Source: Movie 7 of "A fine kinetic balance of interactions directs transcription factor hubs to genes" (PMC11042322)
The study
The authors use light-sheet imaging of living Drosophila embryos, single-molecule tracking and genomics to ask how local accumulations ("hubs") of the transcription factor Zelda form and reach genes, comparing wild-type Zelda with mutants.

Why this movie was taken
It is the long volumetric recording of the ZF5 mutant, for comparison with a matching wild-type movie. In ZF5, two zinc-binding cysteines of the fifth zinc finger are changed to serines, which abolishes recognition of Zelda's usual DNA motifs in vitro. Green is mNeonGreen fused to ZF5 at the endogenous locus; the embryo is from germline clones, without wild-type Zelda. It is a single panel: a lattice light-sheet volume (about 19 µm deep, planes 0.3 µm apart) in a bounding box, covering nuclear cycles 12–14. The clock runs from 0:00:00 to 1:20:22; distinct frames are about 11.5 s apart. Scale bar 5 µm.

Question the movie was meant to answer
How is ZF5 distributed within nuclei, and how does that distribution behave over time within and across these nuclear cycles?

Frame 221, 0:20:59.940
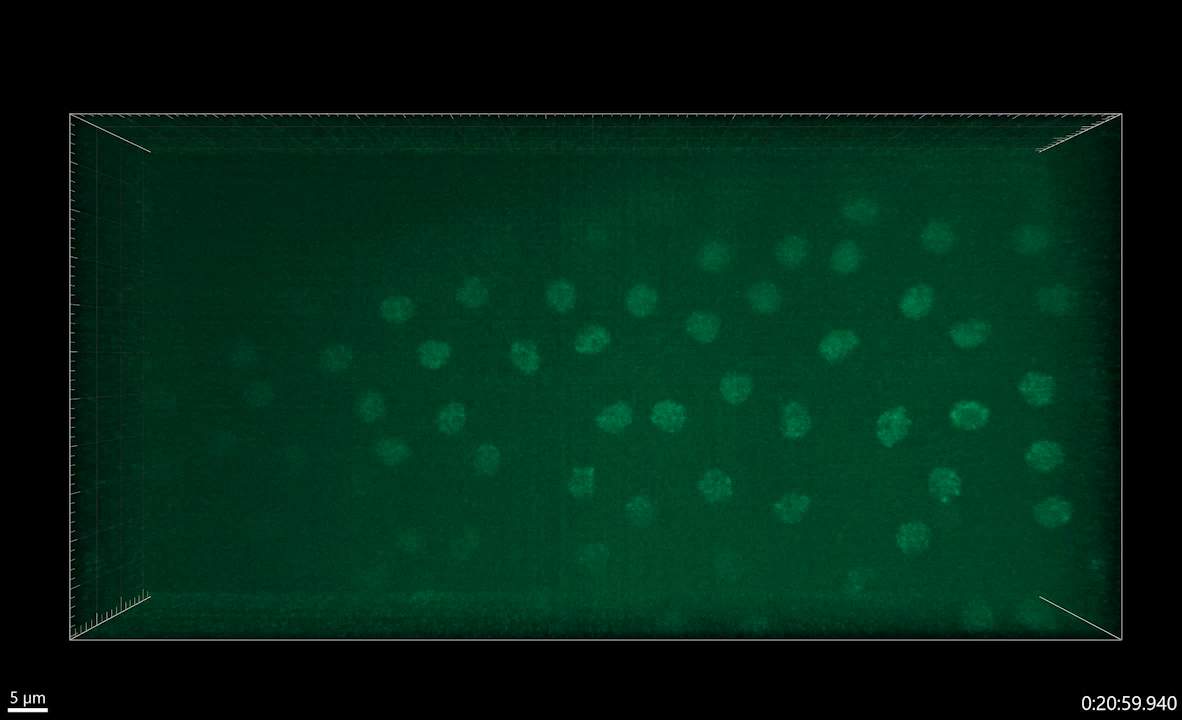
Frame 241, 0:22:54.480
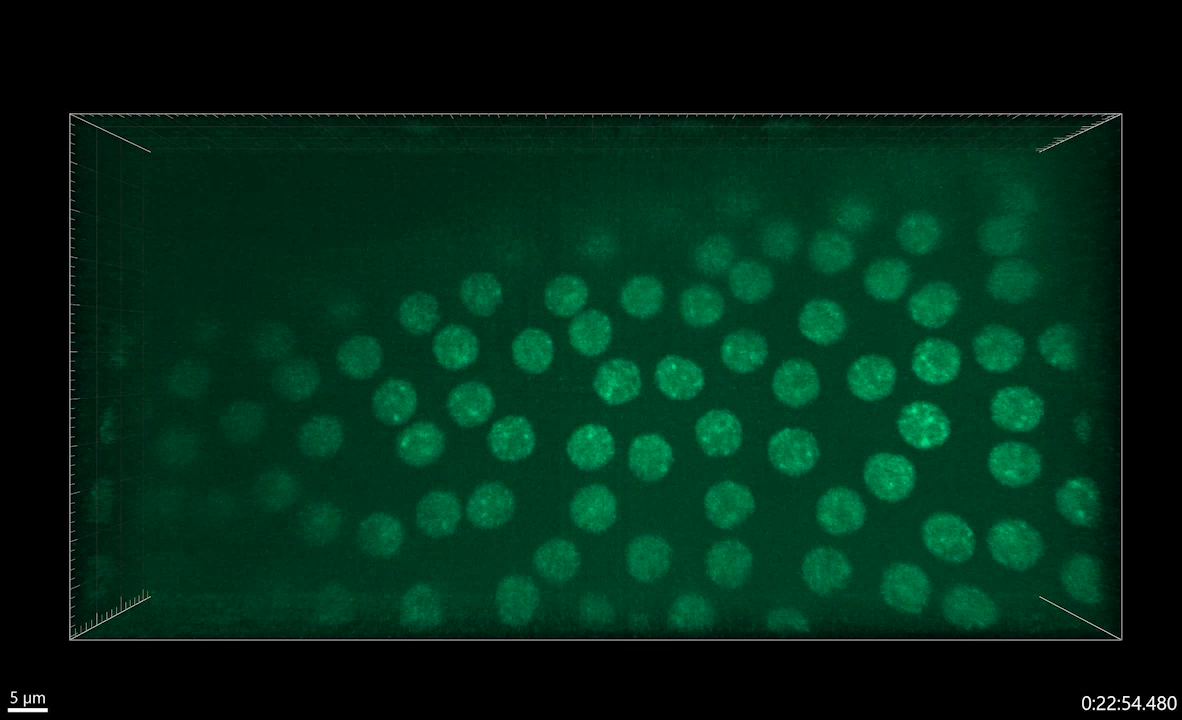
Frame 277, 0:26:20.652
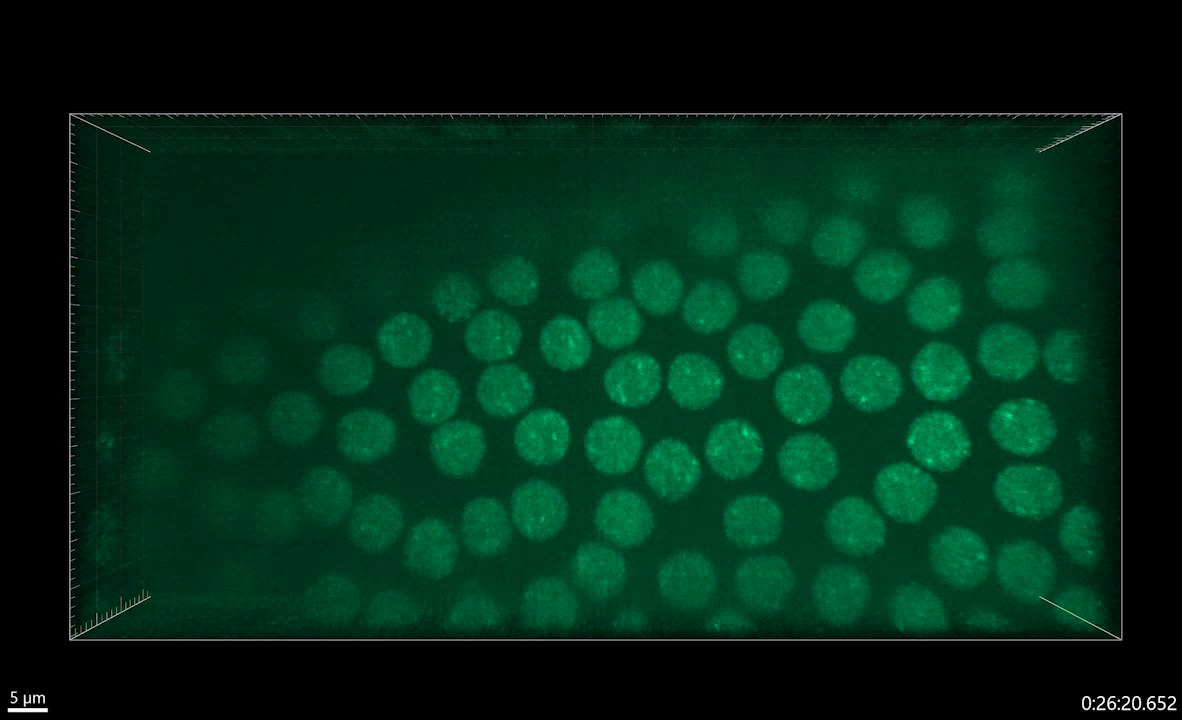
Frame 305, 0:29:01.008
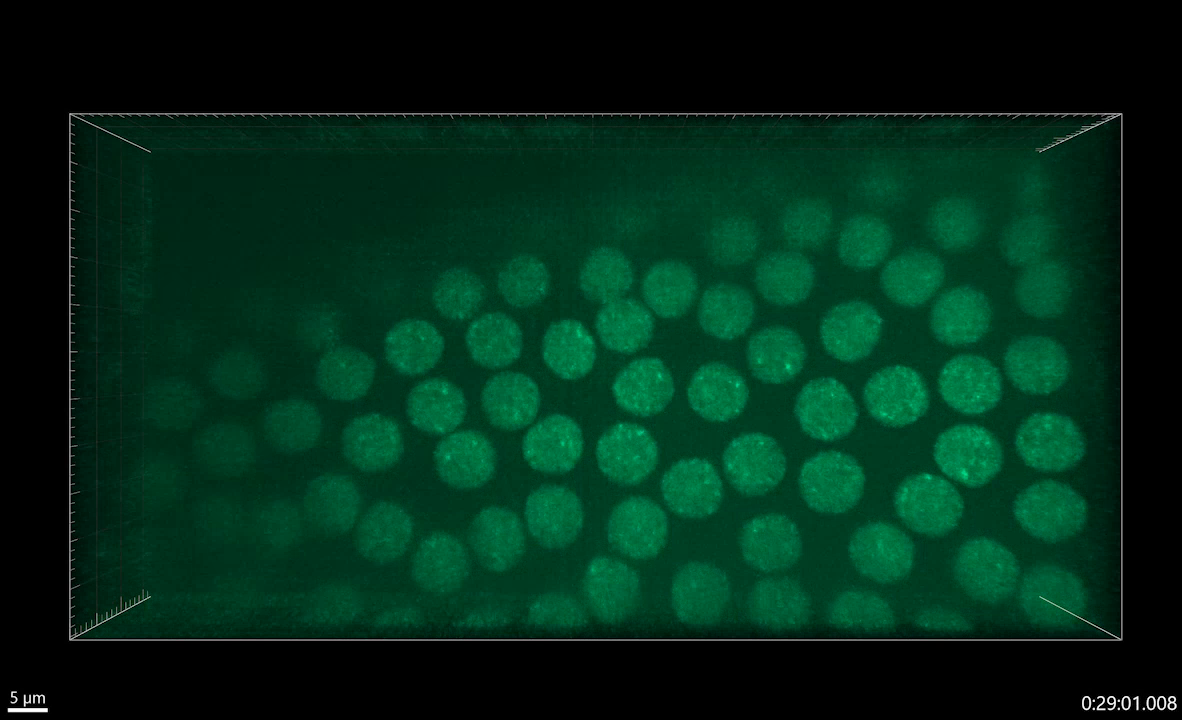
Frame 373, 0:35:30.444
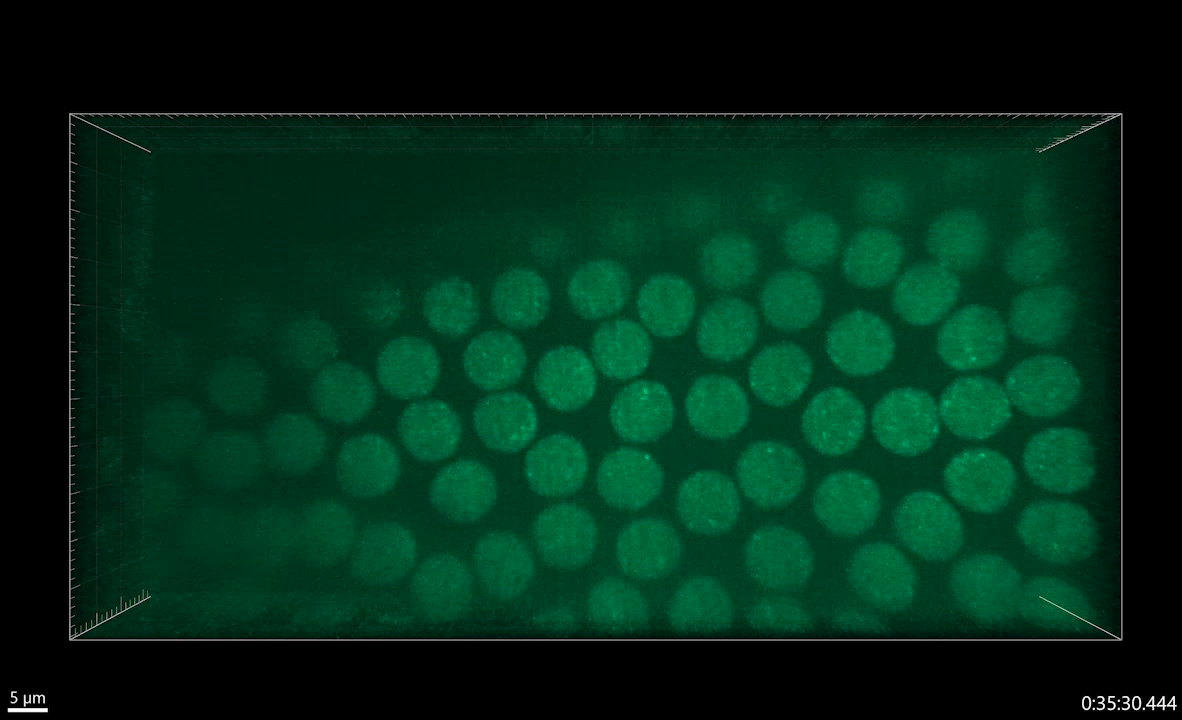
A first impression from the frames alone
A motif-blind Zelda keeps one or two preferred sites per nucleus for minutes, sometimes as a doublet. Seen: most ZF5 is diffuse, but many cycle-13 nuclei carry a compact spot, often at the rim. Some are paired, for example the close doublet at one edge of a nucleus at 0:25:11. In several nuclei a spot returns to the same site for minutes. Known: wild-type Zelda clusters are reported as abundant and short-lived. Inference: losing normal motif recognition may unmask a few sites that hold ZF5 by another route. Candidates are a histone locus body, a repeat or heterochromatin block owned by another factor, or altered specificity of the remaining fingers. The doublet could be homologous or replicated copies of one locus.

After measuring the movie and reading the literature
Some bright Zelda spots last for minutes
In a fly embryo whose Zelda protein cannot read its usual DNA motif, 14 of 47 nuclei held a bright spot in one place for over two minutes, but the one wild-type embryo measured (6 of 46) was not clearly different, so the mutation is not shown to be the cause.

ZF5 is a Zelda that cannot recognise its usual motif. The first reader saw most of it diffuse in cycle 13, with one or two compact spots, often at the rim and sometimes doubled, kept for minutes, and proposed that losing motif recognition unmasks special holding sites.

The results against come first. Wild type was not clearly different: a bright spot was held over two minutes in 14 of 47 ZF5, 6 of 46 wild-type and 11 of 56 ZF5/+ nuclei (p=0.076 and 0.26). At matched enrichment the ZF5-wild-type difference includes zero at three lags, and ZF5/+ exceeds ZF5. Once a site had been empty for three frames, its return was at chance (7.2% versus 5.8%), so 'returning' means persistence with short gaps. Spots are no more peripheral than weak peaks. Close pairs are rarer than chance (11.7% versus 17.6%). The named nucleus has one durable edge spot with changing neighbours. 'One or two' depends on threshold, and a second ZF5 recording shows many. Markers, bleaching and 3D registration are unavailable.

What stands is persistence. The brightest spot is found at the same relative place in 41% of cases after 115 s and 16% after 270 s, against 10% and 5% when another nucleus is substituted; 37 of 45 testable ZF5 nuclei exceed their own null. A separate ZF5 recording agrees: 44% versus 18% at 230 s. Wild type gives 36% versus 11% at 115 s and 20% versus 6% at 270 s. Grid lines that mimicked long tracks were removed.

I infer that some Zelda accumulations stay put for minutes in all three genotypes, and that a weaker granular background makes the ZF5 ones conspicuous. A modest ZF5-specific lengthening remains possible. What anchors them is untested; GAF-linked cofactor sites are the leading candidate only because the paper's CUT&RUN places ZF5 there (Fig. 6). Histone locus bodies or GAF-bound satellites remain open.

The source paper already reports the core: fewer, larger, more static, longer-lived ZF5 hubs, pictured in Figs. 1 and 4, at GAF sites. It measures lifetimes within blocks of about two minutes, so persistence over several minutes is not plotted. What is left as new is small: a minority of spots outlasting that window, from one recording per genotype apart from ZF5. PMC6307861 already calls wild-type hub persistence highly variable.

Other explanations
1) ZF5 itself creates or lengthens minutes-stable sites. For: 14/47 vs 6/46 nuclei, 4 vs 0 over 240 s, strong persistence in the second ZF5 recording, and the paper's own lifetime result. Against: neither count is significant; matched recurrence equal to WT and lower than ZF5/+. 0.3. 2) Histone locus bodies. For: two per nucleus and stable; one to two dBrd4 clusters survive Zelda depletion (PMC10415302). Against: no fixed two-spot pattern, many spots in the second ZF5 recording; no marker, untested. 0.15 as sole identity. 3) GAF-held satellite/heterochromatin. For: GAF puncta, Zelda-independent, linked to satellites (PMC8079149). Against: paper describes ZF5 peaks as promoter-enriched. Untested. 0.2. 4) Paired or replicated copies of one locus. Close pairs below chance (11.7 vs 17.6%). 0.05. 5) The transcribing Antp locus. Paper: enrichment in nc13, one embryo (Fig. S8G). Mine: contrast 0.010 vs -0.001 over 117 nucleus-frames, no significance test or positive control. Cannot tell. 6) Projection, noise or grid lines as the whole cause: 0.03, by the other-nucleus null after line exclusion. 7) Altered specificity of the remaining fingers: untested.

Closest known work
Nearest: PMC11042322 (source, opened): same ZF5 embryos, fewer and longer-lived hubs, GAF-linked sites. Left over: a recurrence measure at 2-6 min, with wild type not distinguishable. PMC6307861 (opened): wild-type Zelda hubs in nc13 'persist for highly variable amounts of time', which already allows long-lived ones; no recurrence test in passages read. PMC10415302 (opened): Zelda clusters largely unstable, HLB-like dBrd4 clusters survive Zelda depletion; no ZF5. PMC13004947 (opened): RNAPII clusters stay with an active gene; HLBs are two or fewer per nucleus; other protein. PMC8079149 (opened): GAF puncta independent of Zelda. PMC8897465, PMC8367384: search listing only.

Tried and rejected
Re-formation at an emptied site: tested, at chance in ZF5 and WT, dropped. First recurrence runs used raw edges and all nuclei; the rim peak was an edge bias shared by all genotypes. Longest WT and ZF5/+ tracks (to 733 s) were box lines; nuclei touching lines removed, all recomputed. Texture correlation with rotation search: high search-inflated null, not used. Antp in projection: no usable answer. Media-2 has 28 distinct frames of 292, so it was not used for minutes-scale persistence. A frame scan ran out of memory. Missing tests that cannot be run here: 3D registration, locus and HLB/GAF/HP1 markers, photobleaching, a free nuclear fluorescent protein, more embryos.

